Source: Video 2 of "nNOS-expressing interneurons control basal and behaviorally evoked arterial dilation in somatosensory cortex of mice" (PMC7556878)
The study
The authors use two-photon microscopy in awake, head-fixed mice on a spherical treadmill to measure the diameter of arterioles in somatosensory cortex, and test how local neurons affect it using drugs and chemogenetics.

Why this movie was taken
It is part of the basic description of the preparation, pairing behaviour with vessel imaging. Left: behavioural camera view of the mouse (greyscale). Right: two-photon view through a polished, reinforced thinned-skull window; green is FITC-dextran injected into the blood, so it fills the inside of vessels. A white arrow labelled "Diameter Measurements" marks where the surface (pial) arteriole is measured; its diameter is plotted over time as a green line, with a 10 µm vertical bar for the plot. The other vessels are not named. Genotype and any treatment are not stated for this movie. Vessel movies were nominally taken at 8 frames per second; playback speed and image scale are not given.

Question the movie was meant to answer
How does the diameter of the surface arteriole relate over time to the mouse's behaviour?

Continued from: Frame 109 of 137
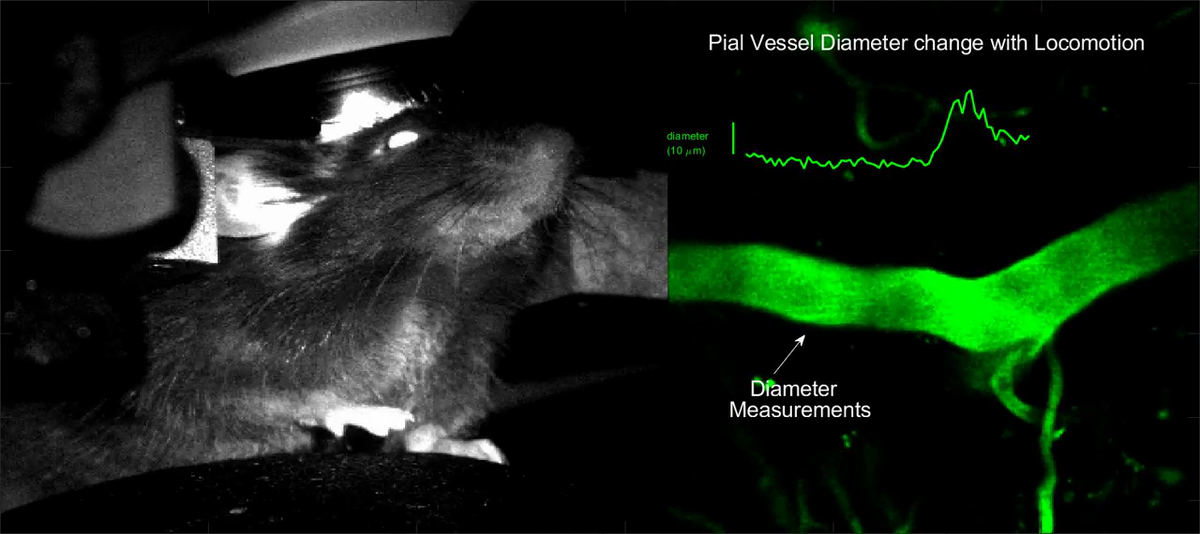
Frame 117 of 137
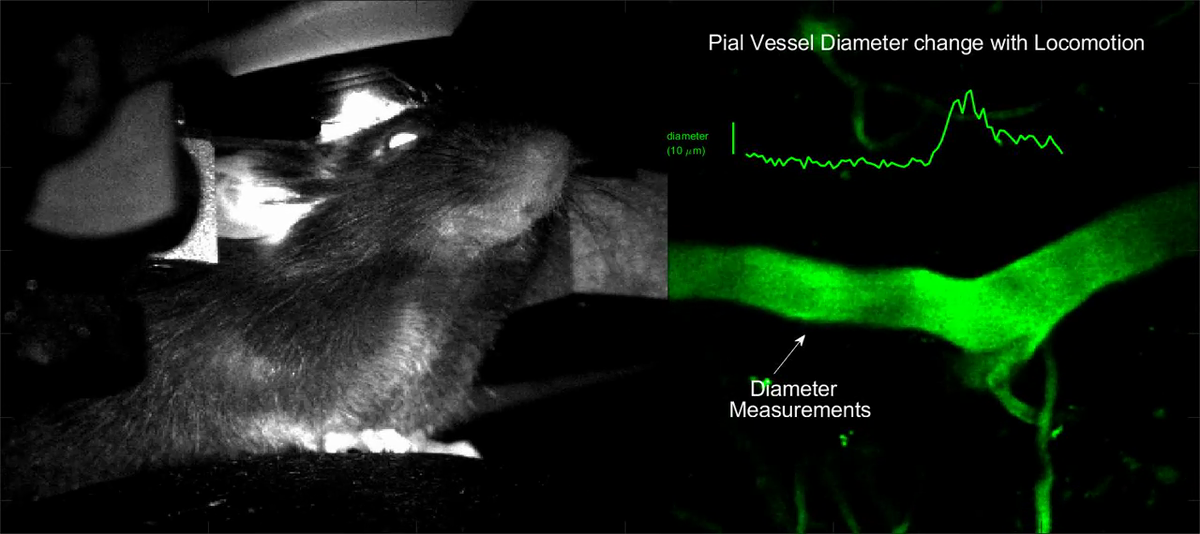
The mouse has stopped walking, and its arteriole is losing most of the partial dilation it held during the last strides. The raised near forepaw is set down at once, both paws settle slightly backward, and then they stay planted, with only a slight stir, for more than half a second at the nominal rate. The whiskers mostly lie back from the neck. Movement-driven input to somatosensory cortex has therefore probably dropped sharply.

The vessel follows within about a second and without an abrupt step. The trace dips, rebounds to about 7 to 8 µm above rest with the paws already planted, then falls to about 4 µm in its last samples. The dextran-filled lumen narrows smoothly throughout, from about 12% to about 3% above its resting width, so the rebound is probably jitter and the narrowing is real. A gradual return is expected, because dilating signals must clear and calcium must rise before smooth muscle contracts again. The fine vessel below the bend dims as the mouse settles, so the brain is also sinking back toward its resting depth, which may contribute a little. Smooth muscle has probably recovered most of its tone.

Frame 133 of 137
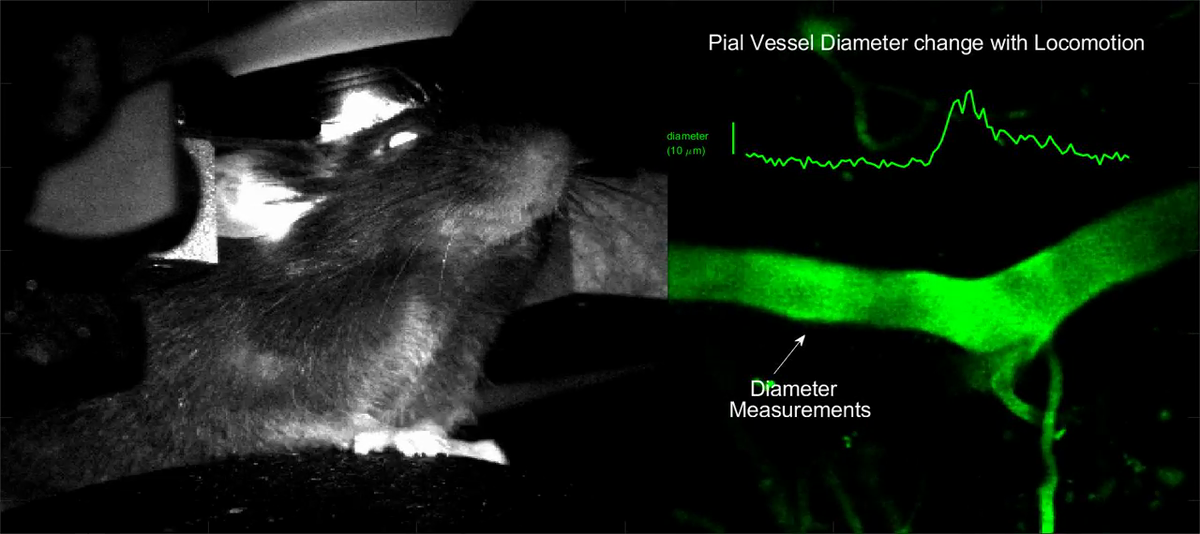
The arteriole has returned to about its resting calibre after the mouse stopped, so smooth muscle tone has largely recovered. While the forepaws stay planted and the whiskers lie mostly back, the trace rebounds briefly, then falls and levels off about 2 µm above rest. The dextran-filled lumen at the arrow is within a few percent of its resting width throughout and agrees. This fits true reconstriction, as dilating signals clear and muscle calcium probably rises again.

Dilation took roughly a second to reach its peak at the nominal rate, while the return took three to four. Much of that return came during walking, so diameter tracked the bout as a whole but not its stride-by-stride activity.

The mouse stirs briefly partway through, with a small forward paw shift and a whisker swing, and the vessel shows no clear response over the next second. In the last movie step it stirs more strongly: both paws jump forward on the ball, and whiskers swing down across the neck. No clear step is visible and the trace only jitters; this last movement is too recent for a dilation to have developed.

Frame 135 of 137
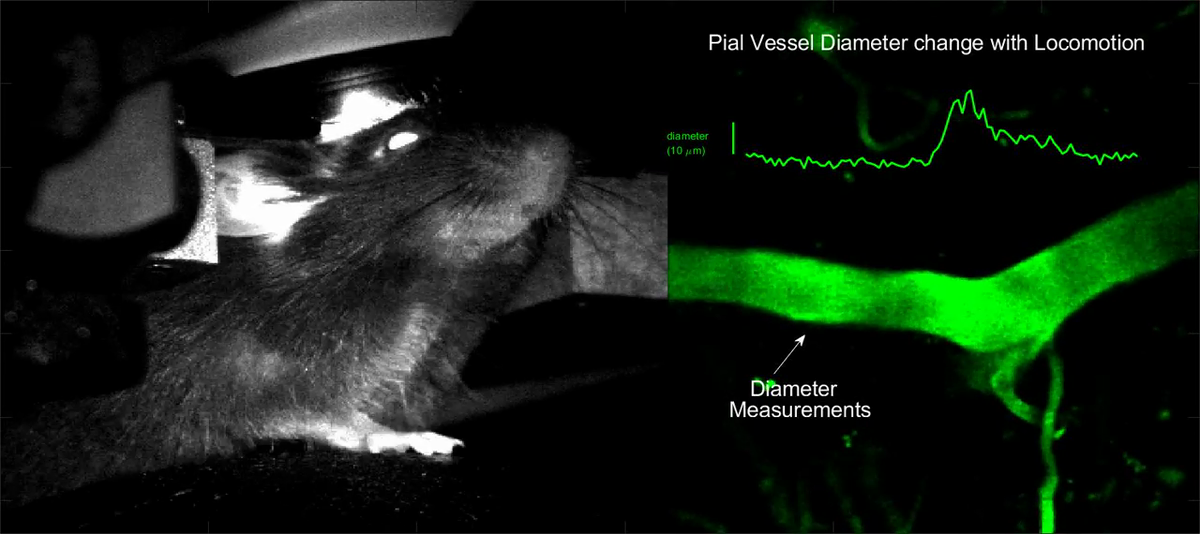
The mouse has begun stepping again, but its arteriole has not clearly responded, so smooth muscle is probably still near resting tone. The near forepaw lifts over the planted far one, then comes down again, while the far paw is carried backward as if pushing the ball. The whiskers that hung across the neck have also swung away. The earlier stirring therefore led into at least one step, and touch, joint-position and motor signals are probably reaching somatosensory cortex again.

The trace gains two samples, up then down by less than 1 µm, and ends roughly where it began, about 2 to 3 µm above the rest before the first bout and level with the opening samples. The dextran-filled lumen at the arrow is wider by only one or two percent, no more than its variation during rest. About a quarter of a second at the nominal rate is probably too short for relaxation to develop, so this neither supports nor weakens coupling. Almost no movie remains to show whether a second dilation follows.

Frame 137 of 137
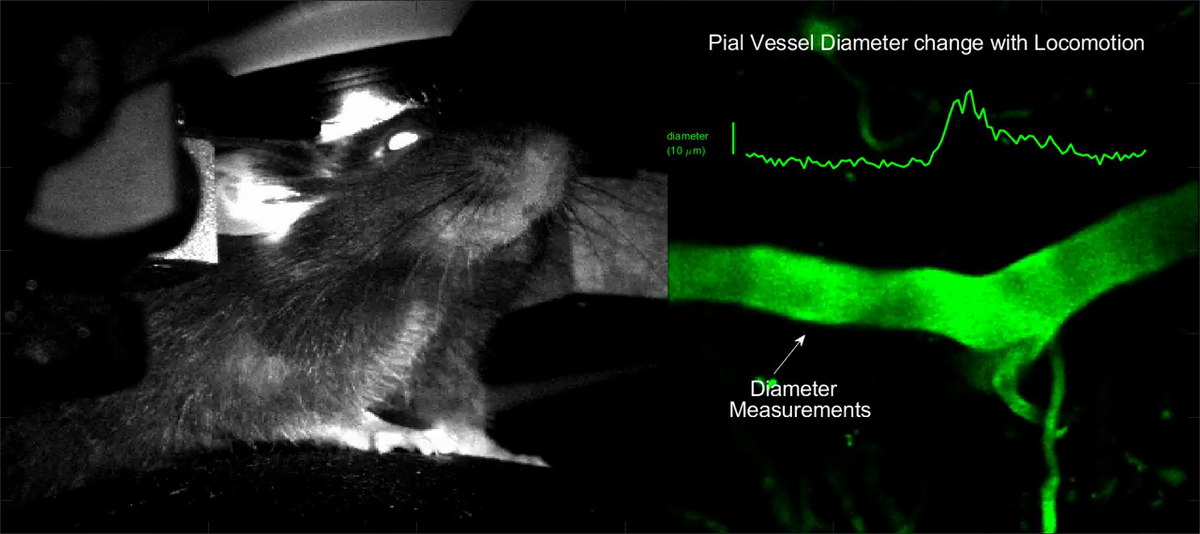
The mouse is walking again as the movie ends, and its arteriole may be just starting to dilate, though this is not yet secure. The near forepaw stays planted while the far one, hidden a moment earlier, comes into view well ahead along the ball. With the previous step, this makes renewed alternation clear. Several whiskers also swing down across the neck, so sensory input and probably arousal are building.

The trace rises about 1.5 µm, to roughly 4 µm above the rest before the first bout. The dextran-filled lumen at the arrow also edges wider, to about 9% above rest, beyond its resting variation and much as at the first onset. The fine vessel below the bend brightens again at the same time, so the brain is moving in depth once more, and that could mimic part of the widening. Early smooth muscle relaxation is plausible but cannot be separated from it in two samples.

The movie therefore shows one full cycle: rapid dilation near locomotion onset, partial loss during walking, and return to near rest afterward. A single bout shows this timing but cannot identify the neurons or signals responsible.

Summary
A cortical arteriole is held partly constricted by smooth muscle. In other work, movement excites local neurons, including those making nitric oxide (PMC11785022), and arousal systems; together they can relax this muscle and lower flow resistance. Here only the plasma-filled lumen and the behaviour are visible, so neurons and muscle are inferred.

The opening still is held until frame 40. At a nominal 8 frames per second, the mouse then rests for about 5.5 s with diameter varying by only a few micrometres. Two short stirs of whiskers and paws (frames 54–56, and weaker at 67–69) cause no clear dilation. Locomotion starts at frames 85–87. The trace reaches about 18 µm above rest by frame 91 and peaks near 22 µm at frame 95, roughly a second after onset. It falls steeply to about 8 µm by frame 101, holds near 8 µm to frame 109 while walking continues, then nears rest by frames 124–133, one and a half to two and a half seconds after walking stops. Stepping resumes at frames 134–137, with an uncertain rise to about 4 µm.

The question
The movie answers partly. Arteriole diameter is stable at rest (frames 53–85), rises with movement onset and strongly within half a second (frames 86–91), peaks near frame 95, declines during walking (frames 96–109), and returns near rest after stopping (frames 111–133). Diameter therefore follows the bout, but neither individual steps nor its full duration at constant size.

The dilation is real. The lumen at the arrow widens by about 30% and follows the trace closely, the arteriole widens on both sides of the bend, and a fine vessel beside it brightens without widening. That brightening shows some movement in depth, which may add to the first few micrometres. The absolute scale is less secure: 22 µm for a 30% change implies a resting diameter near 70 µm, large beside the mean of about 24 µm for pial and penetrating arterioles elsewhere (PMC11785022). The vessel images look blended over several scans, so lags under about half a second cannot be read from them. One complete bout in one vessel cannot establish a reliable lag or show cause, and the second bout is cut off. The companion movie shows the same order in another field: a dilation of about 20% peaking about a second after movement begins.

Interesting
1. Much of the dilation is lost while the mouse still walks, and the limbs move as vigorously at frame 101 as at the peak. Dilating drive may fade, or noradrenaline (a constrictor of this muscle in other work, PMC12516802) or the muscle's stretch response may oppose it. Elsewhere, sustained whisker stimulation makes penetrating arterioles dilate further with time (PMC9780254), so the decline is not a general rule. Confident of the decline, unsure of the cause. Test with longer bouts, treadmill speed, and calcium imaging of neurons and smooth muscle, with adrenergic block.

2. Small stirs leave no clear dilation: about a second and a half after the first and two seconds after the second (frames 54–85). A brief twitch in the companion movie also has none. Small inputs may fall below a threshold, or the response may be under about a micrometre. Low to moderate confidence from three events. Test by averaging many movements graded by size, or by graded whisker puffs.

3. The diameter rises almost with the first large movement and peaks in about a second; in another study arterial blood volume peaked about three seconds after locomotion began (PMC11931294). Arousal or motor preparation could prime the vessel before stepping, though focal shift may mimic the first few micrometres. Low confidence. Test with pupil and ball-speed recording, three-dimensional motion correction, and a nearby vein as a control.

